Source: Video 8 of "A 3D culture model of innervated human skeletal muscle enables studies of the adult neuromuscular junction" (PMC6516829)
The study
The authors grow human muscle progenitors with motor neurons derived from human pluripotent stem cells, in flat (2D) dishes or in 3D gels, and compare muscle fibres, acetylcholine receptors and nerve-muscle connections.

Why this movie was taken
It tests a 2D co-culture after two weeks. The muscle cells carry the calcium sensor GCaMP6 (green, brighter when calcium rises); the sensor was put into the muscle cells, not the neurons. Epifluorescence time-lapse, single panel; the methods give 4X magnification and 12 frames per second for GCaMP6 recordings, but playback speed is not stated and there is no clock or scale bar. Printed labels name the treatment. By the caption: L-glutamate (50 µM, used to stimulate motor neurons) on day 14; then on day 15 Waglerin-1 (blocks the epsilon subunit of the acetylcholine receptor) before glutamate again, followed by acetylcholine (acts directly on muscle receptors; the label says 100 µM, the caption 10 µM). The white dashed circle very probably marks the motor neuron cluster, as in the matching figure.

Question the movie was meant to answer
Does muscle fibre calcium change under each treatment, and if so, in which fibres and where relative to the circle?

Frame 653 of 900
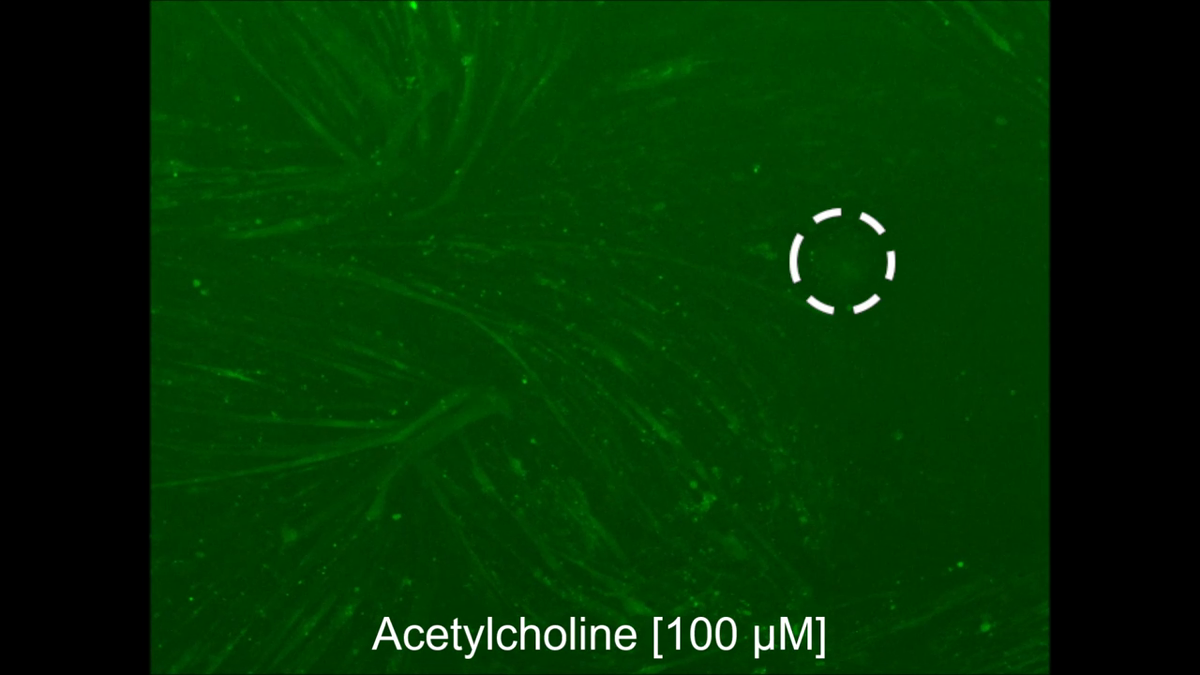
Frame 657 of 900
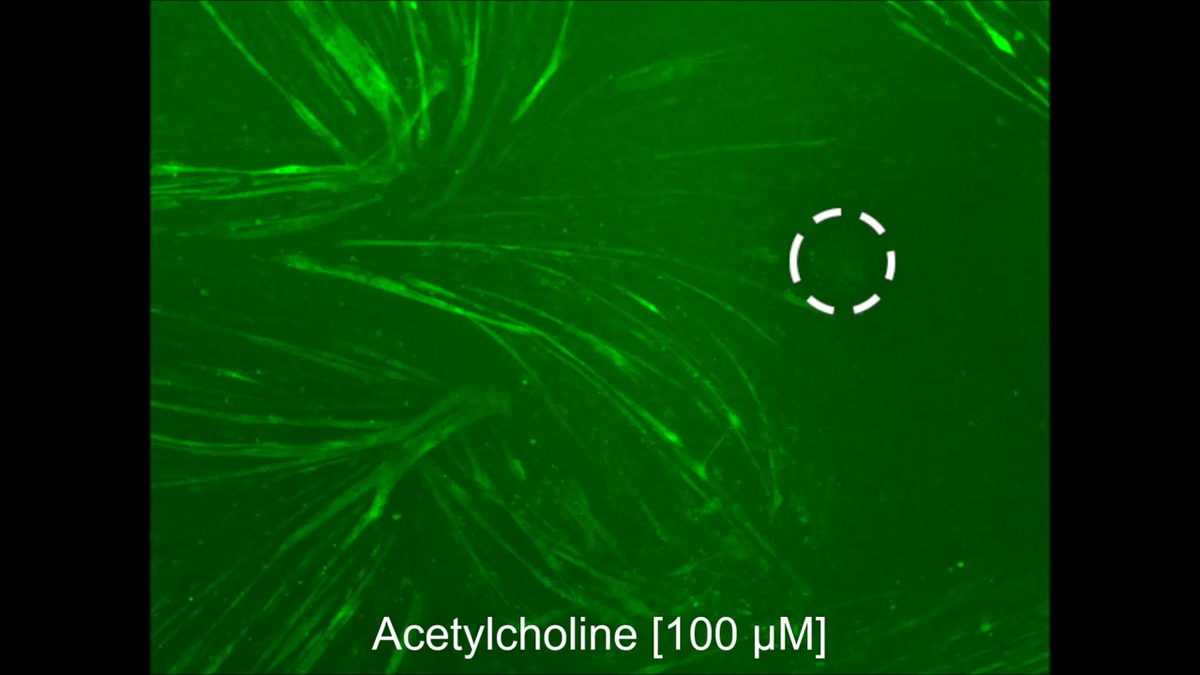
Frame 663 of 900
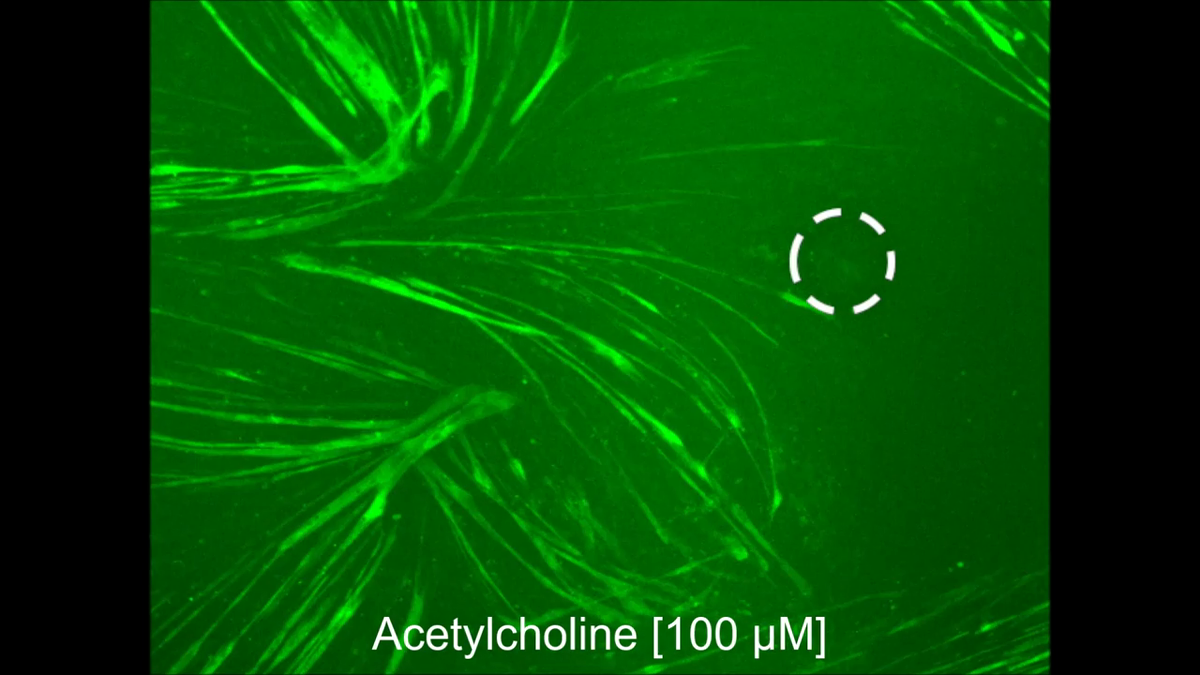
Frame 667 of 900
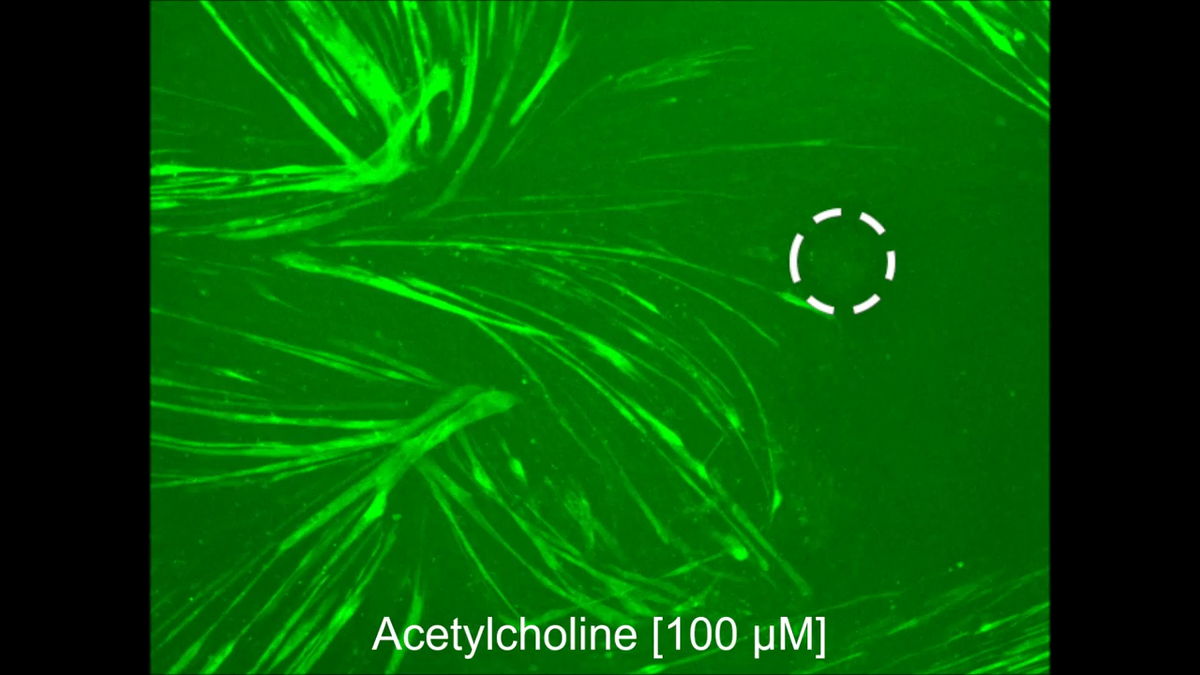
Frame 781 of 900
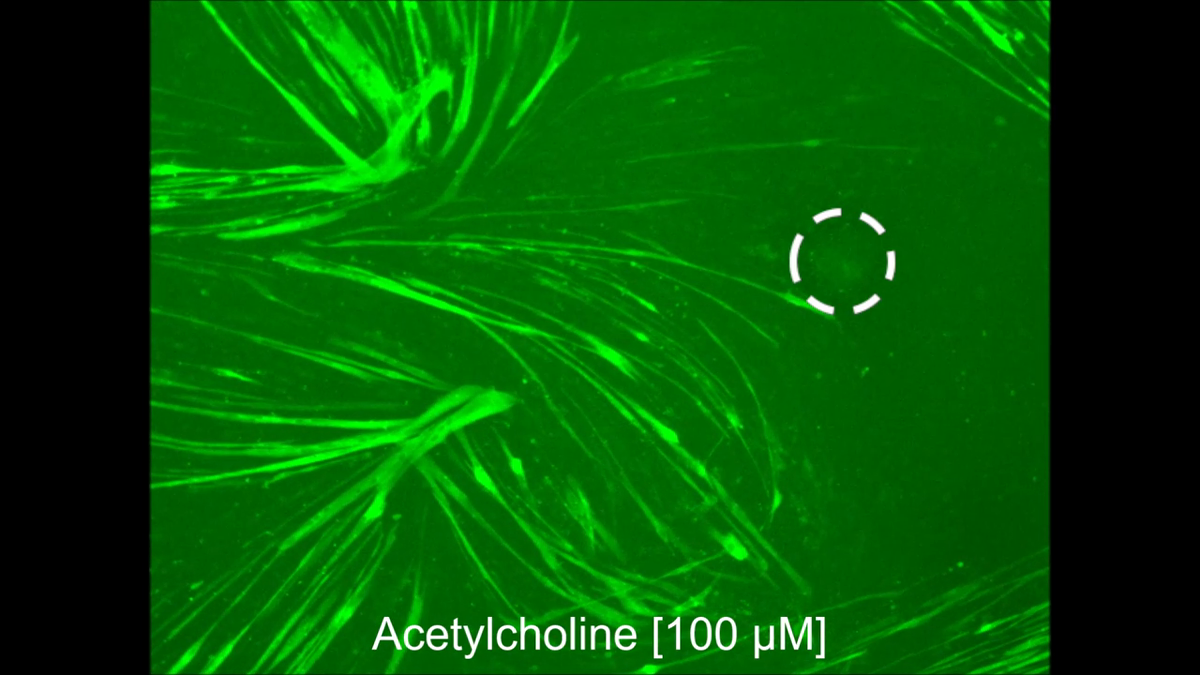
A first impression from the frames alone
Neighbouring fibres answer acetylcholine at very different speeds. Seen: at 657 the horizontal bundle and the diagonal strands of the upper fan are already bright, while the lens-shaped strand right beside them is barely above rest. It is intermediate at 663-668 and strong only by about 693-745, when its neighbours have levelled off. Inference: a drug front cannot easily separate fibres this close, so part of the unequal timing the notes assigned to drug spread or an upper-to-lower order may belong to the fibre itself. Candidates are low receptor density, blocked epsilon receptors with few gamma receptors, poor excitability so that calcium builds by slow entry, a larger volume, or a lower position under other cells. Fast and slow responders could be two maturation states side by side.

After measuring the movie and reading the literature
Side-by-side muscle fibres respond at different speeds
In one dish of human muscle fibres, 26 of 116 traced fibre pieces brightened clearly earlier or later than their close neighbours after acetylcholine, which a smooth spread of the drug does not explain, but the cause is untested and a second dish showed the effect only weakly.

What this movie cannot tell comes first: no fast perfusion, tracer dye, receptor stain or voltage record exists, so why fibres differ is untested, and the one comparable movie supports the finding only weakly.

Seen: when acetylcholine arrives, the lens-shaped strand reaches half its plateau at frame 664.8, while 4 of 4 neighbouring strands above and below are there by 656-657. Its fitted time constant is 12 frames against 1.3-2.3 for three of them. If the file plays at 30 frames per second, as its duplicate pattern suggests, this is about 0.4 s against less than 0.1 s: real, but brief. The strand moves by half a pixel at most, widths stay nearly constant and clipping would hide part of its slowness; true focus was not checked.

The lens is not alone. Of 127 traced strands 41 are slow, and 26 of 116 with a close neighbour differ from it by more than five frames (22 of 102 with no saturated pixels). Position explains about 7% of the timing. At equal distances, pieces of different strands disagree in 93 of 284 pairs, pieces of one strand in 6 of 81. So a smooth drug front is not the whole story here.

Against this reading: in 10 of 46 strands the speed varies along the strand; early and half-rise times correlate at 0.92, so lag and slope are not cleanly separated; background brightening shows that delivery was staggered; and the lens was brightest of those compared at rest. In Video 2, muscle alone in 2D, strand identity holds (intraclass correlation 0.56), but only 2 of 32 strands are slow, 1 of 15 differs from its neighbours (0 of 12 unsaturated), and position matters more. My first pass there included frame-border pieces and showed almost no median difference. In 3D Video 3 the signal runs from edges to core, as delivery would predict.

The reader's inference that some timing belongs to the fibre is partly supported; local access under other cells remains possible. Two maturation states are not seen. Blocked epsilon receptors are unproven: 2D epsilon protein is reported unchanged by neurons, but its mRNA is higher.

The paper shows this field as one still and a 3D whole-tissue trace; other figures opened contain no per-fibre rise speed. The nearest paper opened, PMC8097894, measures acetylcholine or electrical calcium responses in human myotubes but, in the passages read, not adjacent rise speeds. Uneven myotubes are ordinary (established knowledge). This is a modest new case from one dish.

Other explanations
Drug front or mixing: about 15% as main cause in Video 8. Background climbs from 67 to 112 counts over 653-667, and Video 2 shows a real across-field trend. Against: fast strands on both sides of the lens; R2 0.03-0.08.
Local access (strand under other cells): about 15%. Would be strand-specific and could slow slope as well as start; cannot be excluded.
Saturation/display scaling: <5%; result unchanged with zero saturated pixels (22 of 102).
Movement or focus: about 5%; small shift, stable widths, no z data.
Sensor load, buffering or volume: a contributor, 15-20%; correlations about 0.2, lens bright at rest.
Low receptor density: open. Fig. 2-figure supplement 2F stains 2D fibres with bungarotoxin and one broad fibre in the inset looks brighter than others (my visual reading), but no fibre was both stained and imaged for calcium.
Waglerin-blocked epsilon receptors: about 5%. Video 2, no Waglerin named, has some spread but too little to settle it. 2D epsilon protein is reported unchanged by neurons, yet epsilon mRNA is higher in 2D with neurons, which speaks against dismissing it.
Two discrete maturation states: about 5%; a tail, and the histogram gap is the duplicate frame.
Glutamate section: lens and lower band brightened near 361, but background rose too; inconclusive. Likelihoods overlap as contributors.

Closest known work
Nearest opened: PMC8097894 (by keyword): 2D human myotubes, calcium responses to acetylcholine or electrical stimulation; first amplitude, recovery kinetics and sustained signal, discussed as immature. Left as new here: the comparison of rise speed between adjacent fibres in one field. 
PMC6516829 (source, by keyword): amplitude differences between 3D fibres after Waglerin-1; no per-fibre rise speed.
PMC4545874 (by keyword): human myotubes versus adult fibres, similar release kinetics, about six-fold slower decay; speaks against 'immature means slow rise'.
PMC13264364 (by keyword): human muscle cells, cholinergic calcium via nicotinic receptors and voltage-gated calcium channels; no neighbour comparison in passages read.
PMC5593883: search listing only, not opened.

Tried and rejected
Smooth drug front as whole cause in Video 8 (low R2). Neighbour saturation (unsaturated re-run holds). Sideways drift (small). Two-class distribution (gap is a duplicate frame). Width or brightness as sole cause (rho about 0.2). My own earlier wording that Video 2 shows 'the same mixture': withdrawn; the first Video 2 run included frame-border pieces, and the clean run is weak (2 of 32 slow). Earlier wording that slope and not lag is shown for the population: withdrawn (t10-t50 rho 0.92). Glutamate section as internal speed test: inconclusive. 3D single fibres: not attempted.

